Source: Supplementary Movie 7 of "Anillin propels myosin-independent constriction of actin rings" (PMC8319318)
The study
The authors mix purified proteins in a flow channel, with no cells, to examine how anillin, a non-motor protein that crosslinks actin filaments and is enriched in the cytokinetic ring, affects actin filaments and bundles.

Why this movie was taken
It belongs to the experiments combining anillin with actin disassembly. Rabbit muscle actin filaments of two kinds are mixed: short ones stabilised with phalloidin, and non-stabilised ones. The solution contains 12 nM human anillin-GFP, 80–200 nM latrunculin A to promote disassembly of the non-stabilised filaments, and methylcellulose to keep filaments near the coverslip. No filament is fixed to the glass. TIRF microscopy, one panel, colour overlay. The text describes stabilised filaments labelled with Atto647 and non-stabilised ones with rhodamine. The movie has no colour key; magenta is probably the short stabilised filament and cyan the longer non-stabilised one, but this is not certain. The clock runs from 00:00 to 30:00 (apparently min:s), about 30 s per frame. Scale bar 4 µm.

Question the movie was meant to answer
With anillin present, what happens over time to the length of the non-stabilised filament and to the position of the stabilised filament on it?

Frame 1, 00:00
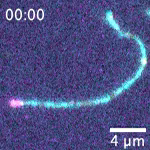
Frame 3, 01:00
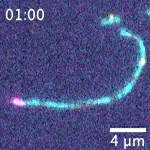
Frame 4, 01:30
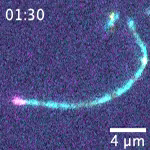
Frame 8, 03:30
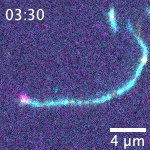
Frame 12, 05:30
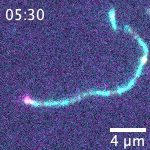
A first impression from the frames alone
A stabilised filament is carried inward with a shrinking filament end for twice its own length, without a motor. Seen: the distance from tip to dim gap falls from about 11.6 to 8.4 µm, and the 1.5 µm stabilised filament stays on the end throughout. The last labelled actin and the anillin-rich zone move with it, and a bright stretch it first lay beside disappears. Nothing labelled is left outside it. Inference: bridges break and re-form so that overlap is kept as actin leaves, so disassembly is coupled to directed transport. This is probably the effect the movie was made to test. The identity of the labels and the need for anillin are not shown here.

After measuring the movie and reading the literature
Shrinking actin end carries a stable filament along
In a cell-free mix with the crosslinker anillin, a short stable actin filament stayed at the end of a longer actin filament that was falling apart and moved about 3 µm with that end; the paper itself reports and plots this effect from this very movie.

The decisive control, disassembly with a load but no anillin, is in none of the movies, so the need for anillin is untested here. What can be checked is whether a short stabilised actin filament rides inward on the shrinking end of a longer one. In this movie it does, in one event.

I straightened the filament in every frame and aligned it to a bright spot that stays in place. The load moved about 3 µm, more than twice its length, while inner bands stayed put and the dim gap shifted 0.28 µm. The tip-to-gap distance fell as the reader said. Signal in the stretch that the end had passed dropped to background.

My first coupling measure (r = 0.98, slope 1.02) used the green edge, which includes anillin on the load itself. With the F-actin colour alone, the correlation is 0.89-0.97 and the slope 0.94-1.23, but step by step it is only 0.54-0.81, and the end moves 2.3-2.5 µm rather than 3. The direction holds; the precision does not.

The movement began at 0.28 µm/min, slowed, and stopped from about 15 to 22 min, when the end stopped too.

Across three movies there are four loads. Two follow the end about one to one (this one and the right-hand load of Movie 6). The load in Movie 5 wanders outward while a tail lies outside it, then moves inward 0.72 µm as the end moves 1.1-1.2 µm. The left-hand load in Movie 6 goes against a strict contact rule, moving 0.83 µm although 0.7-1 µm of actin remains outside it.

The source paper already reports this. Figure 3b is this event, with separate-channel kymographs, the colour key and the pause marked. The text gives a correlation of 0.90 over 13 events and says that full overlaps are kept. Figure S3 shows the contact in Movie 5 and Figure 5b draws the mechanism. A 2007 theory had proposed depolymerisation-driven sliding by end-tracking passive crosslinkers, and anillin was later shown to let actin follow microtubule ends.

Entropic pressure, a ratchet and rebinding links cannot be told apart here, and clipped pixels prevent a test of full overlap. The authors themselves offer the mechanism as a hypothesis. The observation is real and was correctly read as the effect the movie was made to show; the 'break and re-form' mechanism remains inference. Nothing new is left beyond my measurements of this event.

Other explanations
1. Retreating end acting as a ratchet on a diffusing load, with no entropic push. Seen for it: Movie 5 load wanders before contact and follows at less than one to one after. Against: none decisive. About 0.27 as mechanism.
2. Load moves by its own partial-overlap sliding on a hidden second filament, timing only coincident. For: it slows with time, and Movie 6 left moves without the visible end reaching it. Against: joint pause and loss of actin signal. About 0.07.
3. Contaminating myosin (0.15-0.2% of preparation). Against: sliding with AMP-PNP and hexokinase, though tested only for partial-overlap sliding. About 0.04.
4. Drift or whole-filament sliding. Against: bands move 0.04 µm or less and the gap 0.28 µm while the load moves 3 µm. About 0.01.
5. Bleaching mimicking retreat. Against: the load itself moves and inner bands stay bright. About 0.01.

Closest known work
Nearest: PMC8319318 (source paper, opened): same event, same coupling, same proposed mechanism. Left as new: nothing beyond my numbers for this event.
PMC1936222 (opened): 2007 theory that depolymerisation with end-tracking passive crosslinkers slides actin filaments and gives contractile stress without motors; no experiment, and the crosslinker holds the end.
PMC12402178 (opened): anillin lets actin filaments follow growing and shrinking microtubule ends; similar cargo behaviour, different track.

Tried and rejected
First colour guess (yellow = long actin, cyan = anillin, as in Movie 8) was wrong; Fig. 3b gives the key. Load overhang beyond the actin end: 0.04-0.26 µm by green edge, 0.7-1.2 µm by cyan half-maximum, and either sign by threshold; dropped because load pixels are clipped. A speed-dependent lag built on it was dropped too. A second bright boundary near -7 µm at 0-8 min may be another filament's end but could not be tracked. My earlier count of '2 of 2 movies repeat' was too generous and is replaced by counts per load. Movie 3 was decoded but not analysed.

